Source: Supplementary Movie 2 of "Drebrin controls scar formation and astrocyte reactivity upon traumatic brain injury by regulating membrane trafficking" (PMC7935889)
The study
The authors compare wild-type mice with mice lacking drebrin, using needle stab wounds in the cortex and scratch wounds in cultured astrocytes, and ask what drebrin does in astrocytes after injury.

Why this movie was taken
It belongs to the scratch-wound tests in culture. A pipette tip is drawn through a confluent layer of mouse cortical astrocytes, and the cells are then filmed live. The cells express Lifeact-GFP (green), which labels filamentous actin; cells without the probe are not visible. Left panel: wild type (labelled DBN+/+). Right panel: drebrin knockout (labelled DBN-/-). Filming began 4 h and ended 24 h after the scratch. The methods describe widefield imaging with a 40x objective and 20-min intervals for such experiments, but the interval of this file is not confirmed. No clock or scale bar is visible in the frames seen, and the scratch itself is not labelled.

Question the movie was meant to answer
How do astrocytes with and without drebrin behave, in shape, actin and movement, in the hours after a scratch wound?

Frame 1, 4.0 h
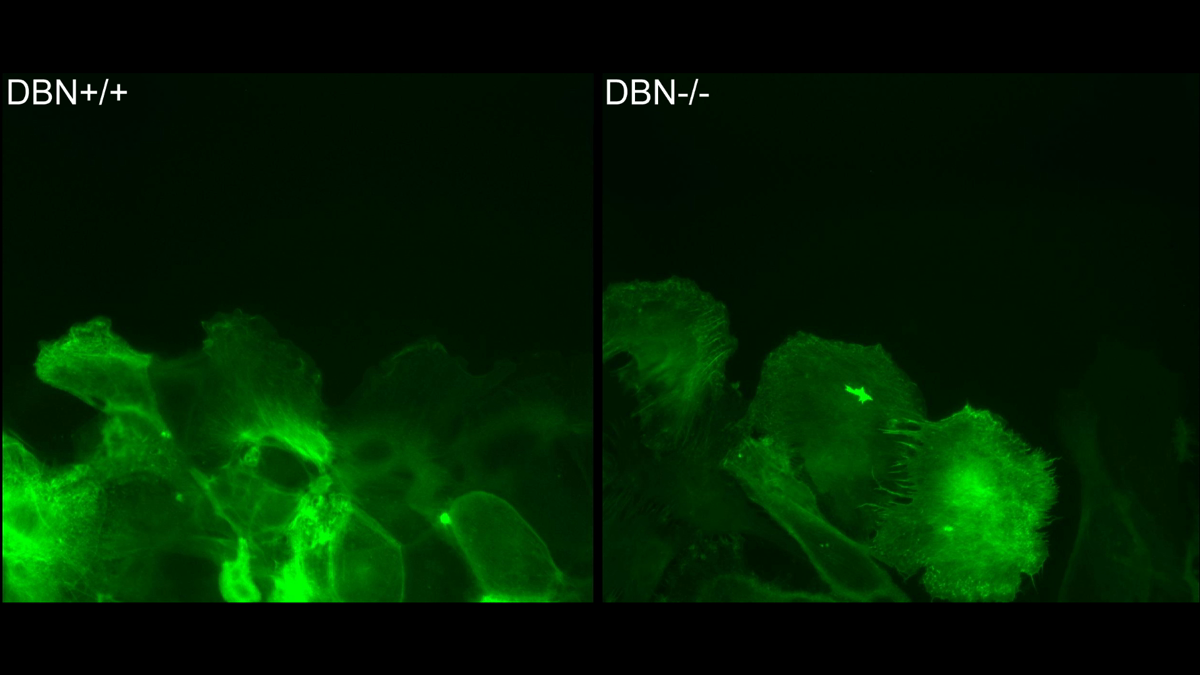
Cortical astrocytes in a confluent layer press against one another on all sides, and a scratch gives the border cells a free edge. In wounded astrocyte cultures generally, Rac- and Cdc42-driven actin assembly pushes protrusions into the gap, while actomyosin bundles anchored at adhesions pull on the cell body; over many hours the cells polarize and elongate toward the wound. Drebrin binds along actin filaments and stabilizes them, and in other cells it also links actin to microtubules, so the knockout asks whether this outgrowth can be built and maintained without it.

Four hours after injury, both genotypes already have actin-rich edges facing a probe-free region, probably the scratch, although unlabelled cells could sit there unseen. Wild-type border cells carry broad, ruffled fronts, which suggests active lamellipodia, with thicker Lifeact-positive bundles crossing the cell behind them; several overlap neighbours. The knockout astrocytes also spread and assemble F-actin, so drebrin is not required for either. Two look rounded and broad, and short actin spikes fringe their sides, which could be filopodia or retraction fibres. A fourth, very dim knockout cell holds a smooth, thin lamella farther into the gap than the brightest cell beside it. With so few cells, varying probe levels and no motion yet, these shape differences cannot be assigned to genotype.

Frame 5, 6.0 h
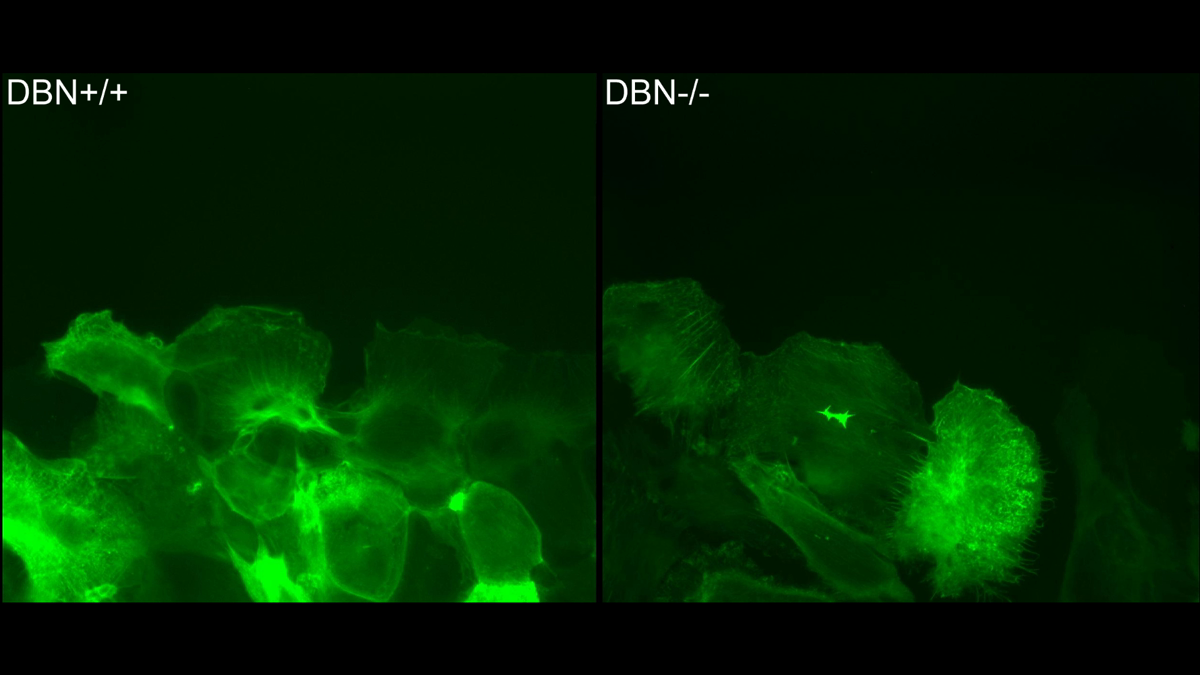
Border astrocytes of both genotypes are remodelling protrusions and adhesions more than they are travelling. The central wild-type cell widens its front into a fan with a continuous F-actin rim, while its neighbour toward the right also pushes a broad edge modestly forward. Bundles run from the fan back to a dense band near the cell body, probably linking adhesions to actomyosin tension, so the cell can spread before its rear moves.

The brightest knockout cell pushes a blunt tip steadily toward the gap but narrows as its sides withdraw, first the side away from its labelled neighbour, then the side overlapping it. Spikes left outside these retreating margins are most likely retraction fibres, still attached to the substrate or neighbour. F-actin puncta then appear near its outer side; small adhesions or surface microvilli are both possible. The other two knockout fronts hardly advance, so drebrin loss permits protrusion here, and one narrowing cell cannot establish a genotype effect.

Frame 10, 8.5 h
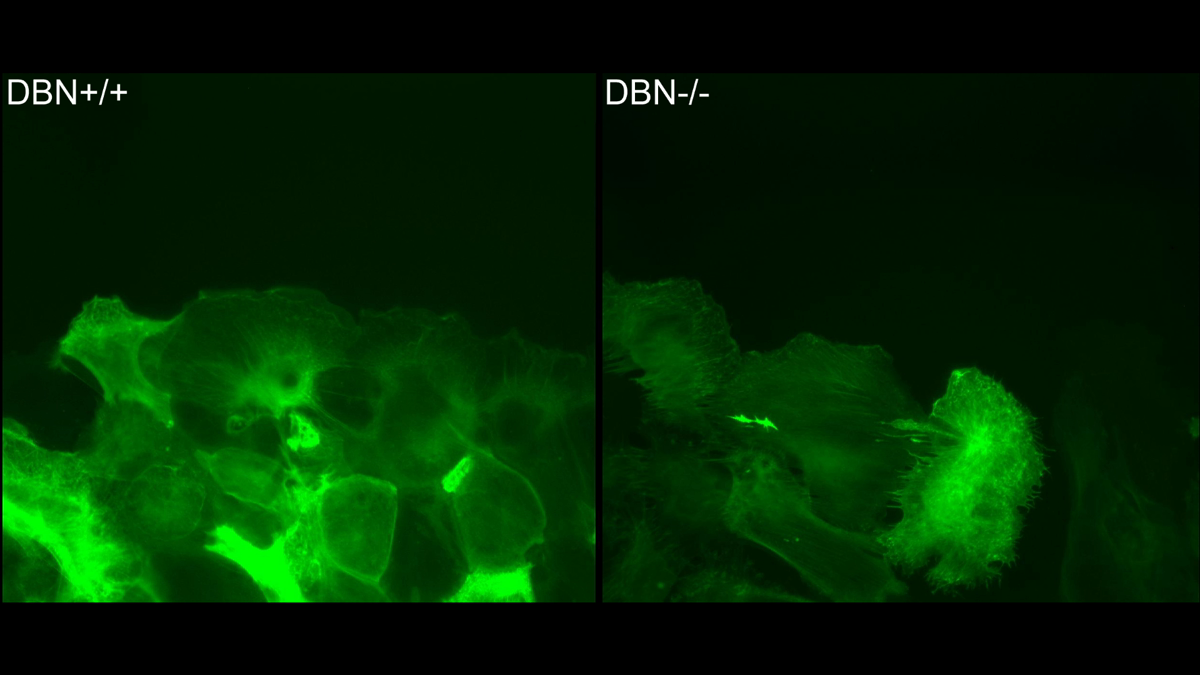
Wild-type border astrocytes are joining their protrusions into one shared front, which advances only slightly. The central cell's fan spreads sideways until it meets its right-hand neighbour, closing the cleft between them by 8.5 h. Behind it, the dense F-actin band reshapes into a ring with radiating bundles, probably an actomyosin hub coupled to the front. The leftmost cell narrows at its waist while keeping a ruffled tip, consistent with tension between anchored ends.

The brightest knockout cell continues a modest advance. A dense axial F-actin band appears briefly at 6.5 h, then the side facing its neighbour caves in, suggesting local contraction. Fibres left across that neighbour later thicken into finger-like sheets, so the cell probably re-extends along them. Its outer puncta become sparse within an hour, favouring short-lived structures. The other knockout fronts stall, while a small spiky F-actin body, perhaps a cell fragment, travels across the middle cell.

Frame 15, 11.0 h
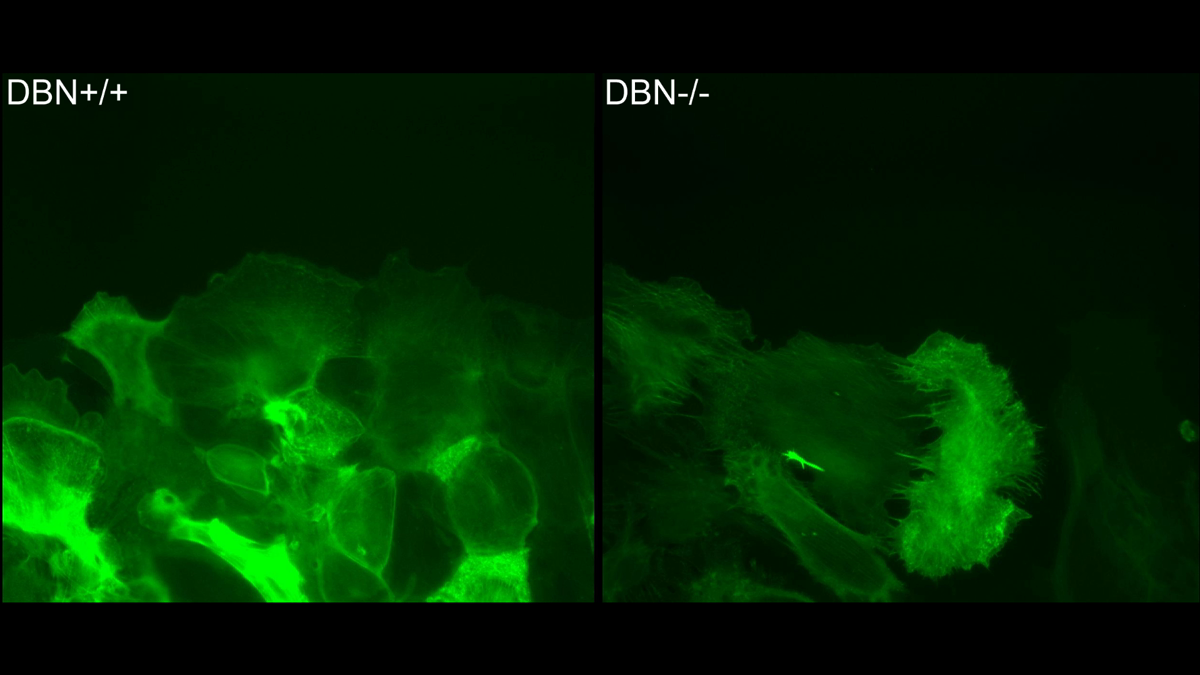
Wild-type border astrocytes pause, then advance together. At 9.5-10 h the central cell's front flattens behind a dense F-actin line, probably a contractile arc or folded ruffle. A small bulge passes it at 10 h, and by 11 h this cell and its right-hand neighbour have pushed scalloped lamellae clearly farther into the gap. The F-actin ring behind the front disperses meanwhile, perhaps as tension is redistributed. Just behind that ring a separate second-row cell spreads, its own dense F-actin patch enlarging into a ruffled mass. The leftmost cell stays put, but a brighter cell below it sends out a new lobed lamella.

The knockout's brightest cell advances about as far as the wild-type central cell in this interval, so early outgrowth can keep pace without drebrin. Its tip breaks into points joined by concave edges, as expected when membrane is pulled between anchored adhesions, then becomes a rounded lamella that reaches sideways to the neighbour. The fingers across that neighbour thin and vanish by 10 h, so re-extension there was only transient. Its waist narrows as both ends flare, suggesting competing protrusions. The middle cell's front barely advances, the leftmost spreads mainly sideways, and the dim fourth cell edges forward.

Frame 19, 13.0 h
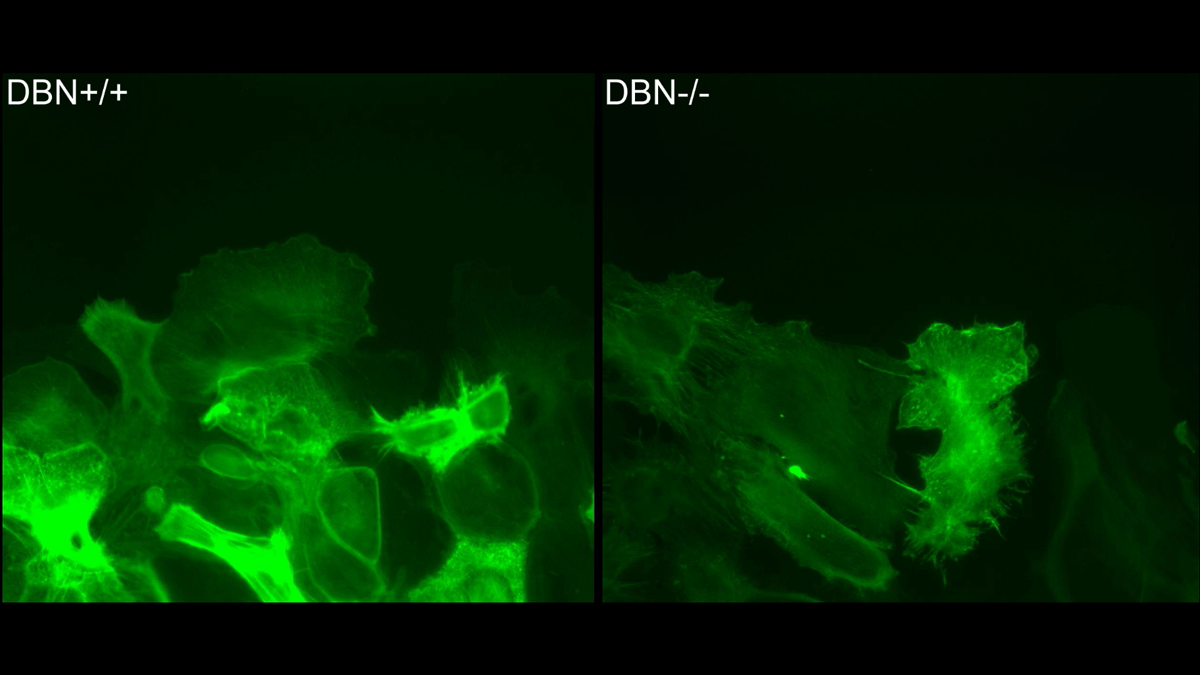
The wild-type front loses a member: the central astrocyte's right-hand neighbour keeps its broad lamella until 12 h, then collapses by 12.5 h into a compact, F-actin-dense body. Spikes left along its gap-facing side are probably retraction fibres. By 13 h two compartments flank a bright F-actin mass, so this may be mitotic rounding followed by division; its irregular shape also fits contractile collapse, and there is no DNA label. A paler cell from behind slides into the vacated space by 13 h. The central cell creeps on only slightly, while the dim border cell on the far side of the breach keeps advancing, so the front outlasts the loss of this partner. Behind the central cell, the second-row cell bearing the dense F-actin mass spreads and largely closes the adjoining cleft.

The brightest knockout cell becomes more polarized: its gap-facing end broadens into a ribbed lamella and advances modestly, while its opposite end narrows and withdraws by more than the front gains, so the body is translocating. Long fibres toward its neighbour remain as the intervening margin retracts, consistent with persistent adhesions. The middle cell's front gains nearly as much; the leftmost gains nothing.

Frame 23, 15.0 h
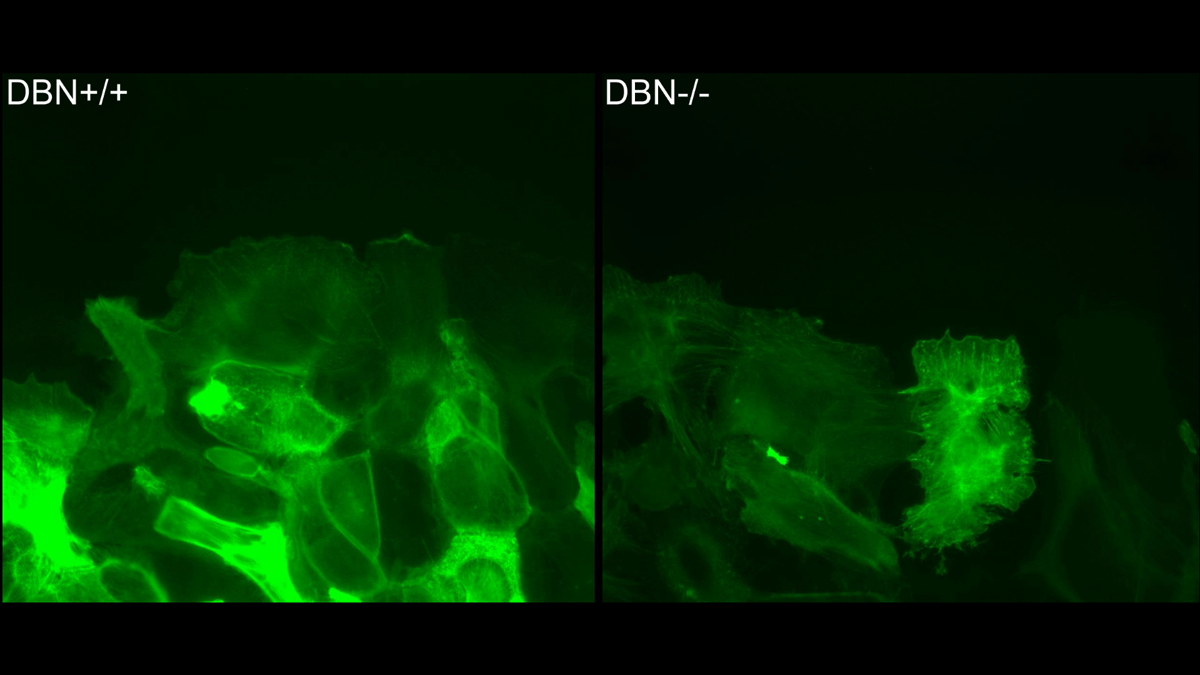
Wild-type astrocytes restore a shared front, largely through respreading of the compact right-hand cell. By 13.5 h it has flattened into two compartments separated by dense F-actin. Ruffles seen ahead of it then lie at the margin of the paler cell in the breach, but by 14-14.5 h a thin lamella, its fibres leading back to the left-hand compartment, extends beside the central cell nearly level with its front. Two respreading compartments make mitosis more likely than contractile collapse, and the lamella probably belongs to a daughter, but overlapping cells and the lack of a DNA label leave both points open. The central cell stalls and flattens its front while widening toward this neighbour; the dim border cell on the other side continues forward.

The brightest knockout cell retracts its tip slightly by 14 h, then holds it there and reshapes it into a squared, ribbed lamella. Its rear barely moves, so its earlier forward travel has paused. An F-actin ring flashes at its waist at 13.5 h and is gone by 14 h, fitting a circular dorsal ruffle or macropinocytic cup. Its indented side refills as the middle knockout cell spreads sideways toward it, narrowing their cleft.

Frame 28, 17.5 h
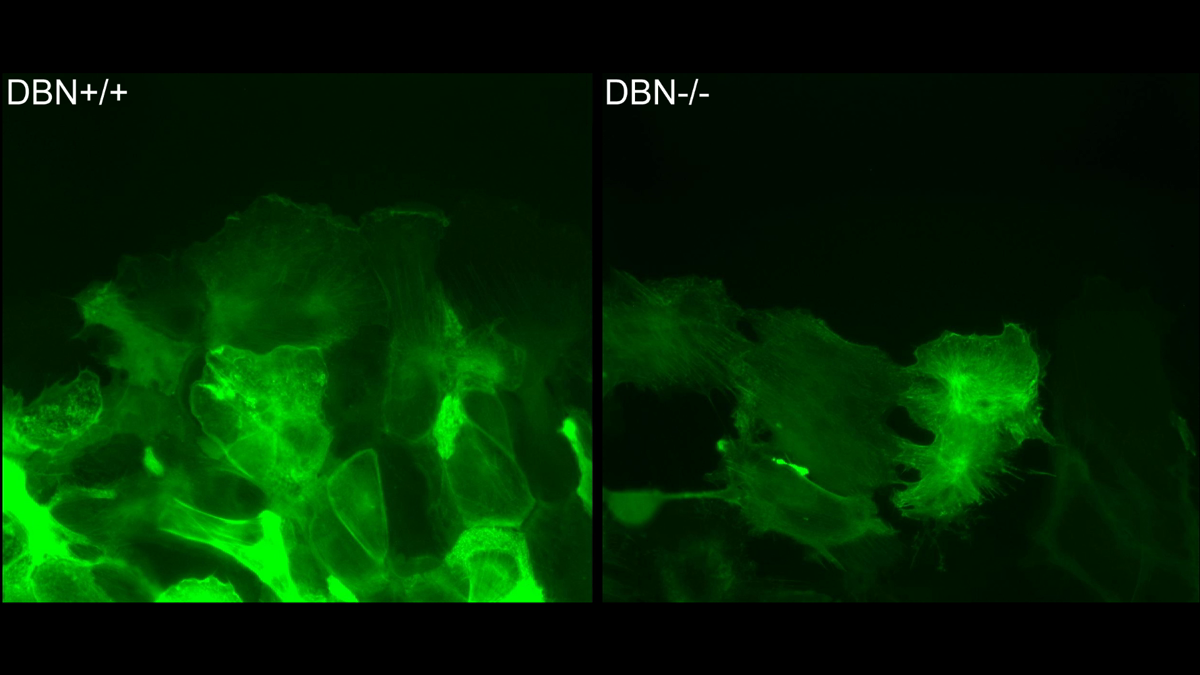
Wild-type border astrocytes turn respreading into sustained forward travel. The central cell and the presumed daughter beside it advance side by side in small steps throughout, their largest joint gain since 11 h, and the daughter ends with a continuous F-actin rim, fitting an active lamellipodium. In the cell behind them, the dense F-actin mass shrinks and splits as that cell widens, probably as stored or contractile actin is remodelled for spreading. Advance is not uniform: the lobed lamella sent out by the brighter cell below the leftmost one withdraws by 16.5 h, and a puncta-rich lobe occupies its place by 17.5 h.

Knockout astrocytes lose lateral contact. The leftmost cell pulls away from the middle one, leaving strands across a widening cleft, while neither front gains ground. Then a spread second-row cell behind them rounds up between 17 and 17.5 h into a ball on a long tether, opening a large void; mitotic rounding or detachment could do this. The brightest cell's refilled side caves in again between anchored points. Its rear withdraws about twice as far as its tip gains, so it shortens while moving weakly forward, and the dim fourth cell also edges ahead.

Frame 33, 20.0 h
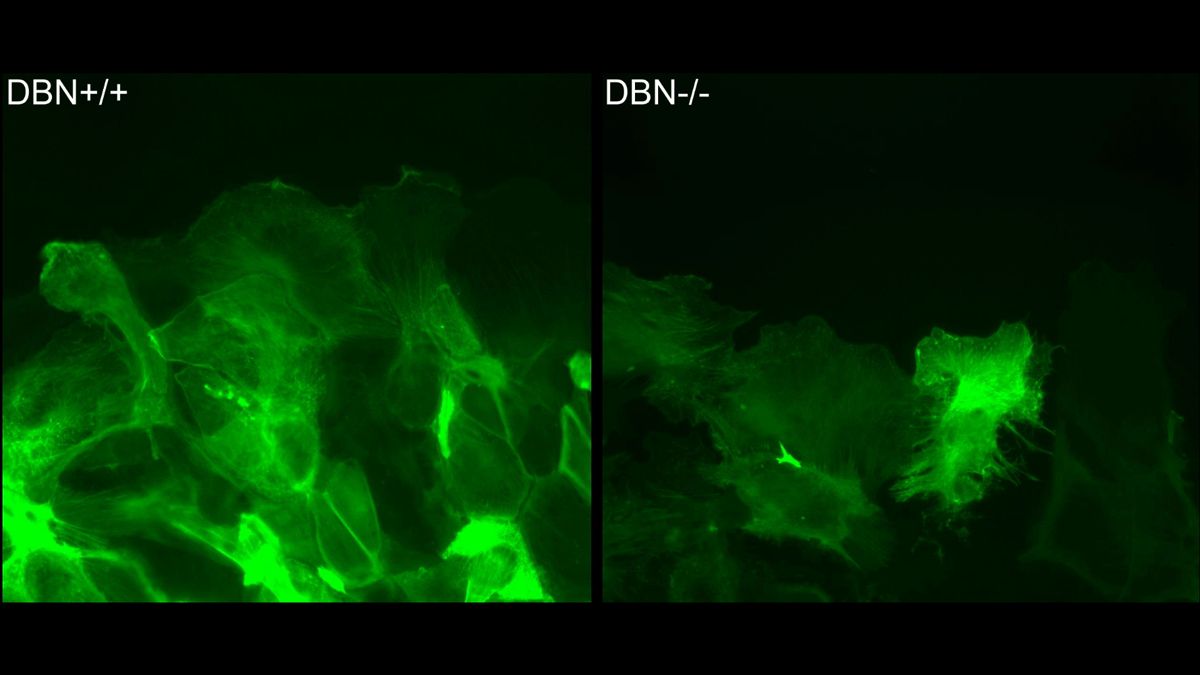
Wild-type border astrocytes keep advancing, and one becomes strongly polarized. The leftmost cell extends its tip into the gap until about 19 h, then holds it while its trunk thins to a stalk behind a bulbous, ruffled end; protrusion followed by contraction is likely, perhaps with squeezing by neighbours. Beside it, the puncta-rich lobe spreads into a broad, fibre-filled sheet as its puncta thin out toward the rear, consistent with surface microvilli being flattened. The cell behind the central one pushes a smooth F-actin-rimmed lamella across the central cell's territory, then meets the leftmost cell at a bright contact by 20 h. The central front gains modestly and stalls after 19 h, while the presumed daughter overtakes it.

Knockout fronts diverge. The dim fourth cell advances its broad lamella at least as far as the wild-type central cell does here, so drebrin is not indispensable for travel. The brightest cell reaches sideways toward the middle cell, then withdraws by 20 h into a more compact, F-actin-dense body trailing probable retraction fibres. The rounded second-row cell flattens again by 19.5 h as neighbouring lamellae close much of the void, which favours reattachment, perhaps after mitosis, over death. The leftmost cell re-extends a pointed edge toward the middle one.

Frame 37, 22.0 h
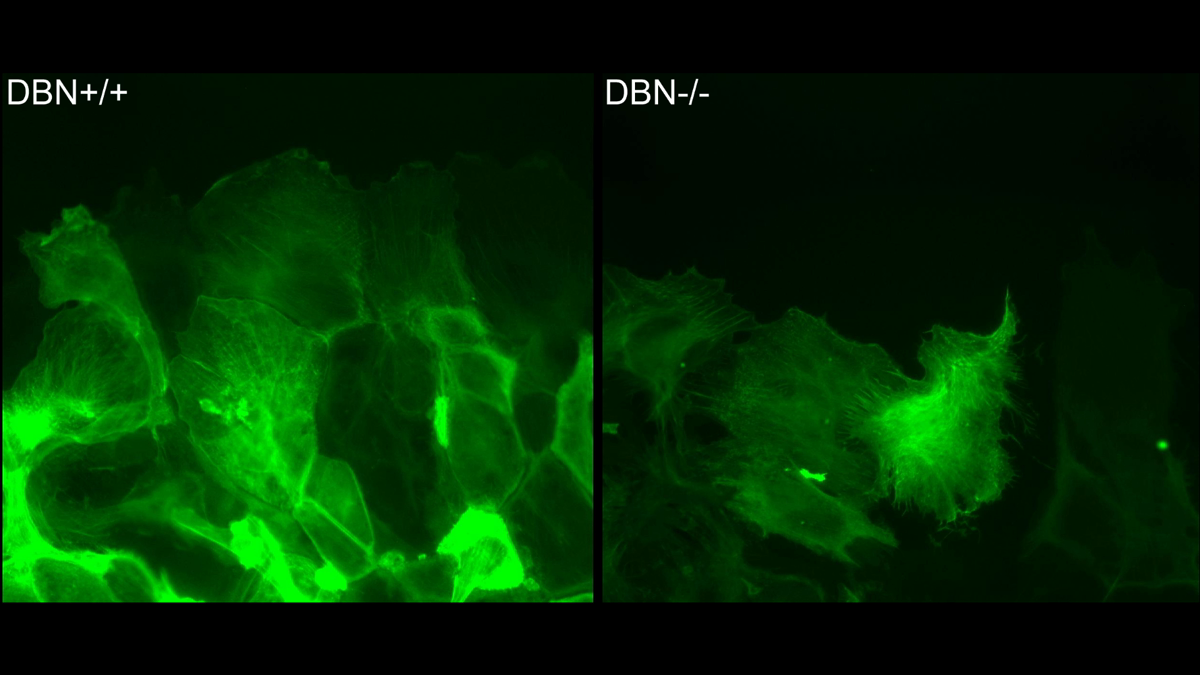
Wild-type border astrocytes again turn actin assembly into forward travel. After 20.5 h the central cell's broad lamella advances steadily and overtakes the presumed daughter, which barely gains. Its rear boundary does not follow yet: a dark seam opens there as the cell behind draws its lamella back and loses much of its new contact with the leftmost cell. The central cell therefore lengthens as protrusion outpaces movement of its rear, and the junction with the leftmost cell was not stable. The leftmost cell's ruffled tip also resumes its advance, while the sheet below it rounds into a fan with radial fibres.

The brightest knockout cell's compaction was transient: it respreads, but mostly sideways and rearward. Fingers reach over the middle cell by 21 h, then a ribbed fan opens away from the gap as F-actin shifts toward the rear. Its former front narrows to a pointed tip, which still extends forward. Adhesion and protrusion therefore persist, but this cell's polarity is probably unstable. The dim cell beside it pushes pointed protrusions ahead of a broad margin that gains only a little; the other two fronts hardly change.

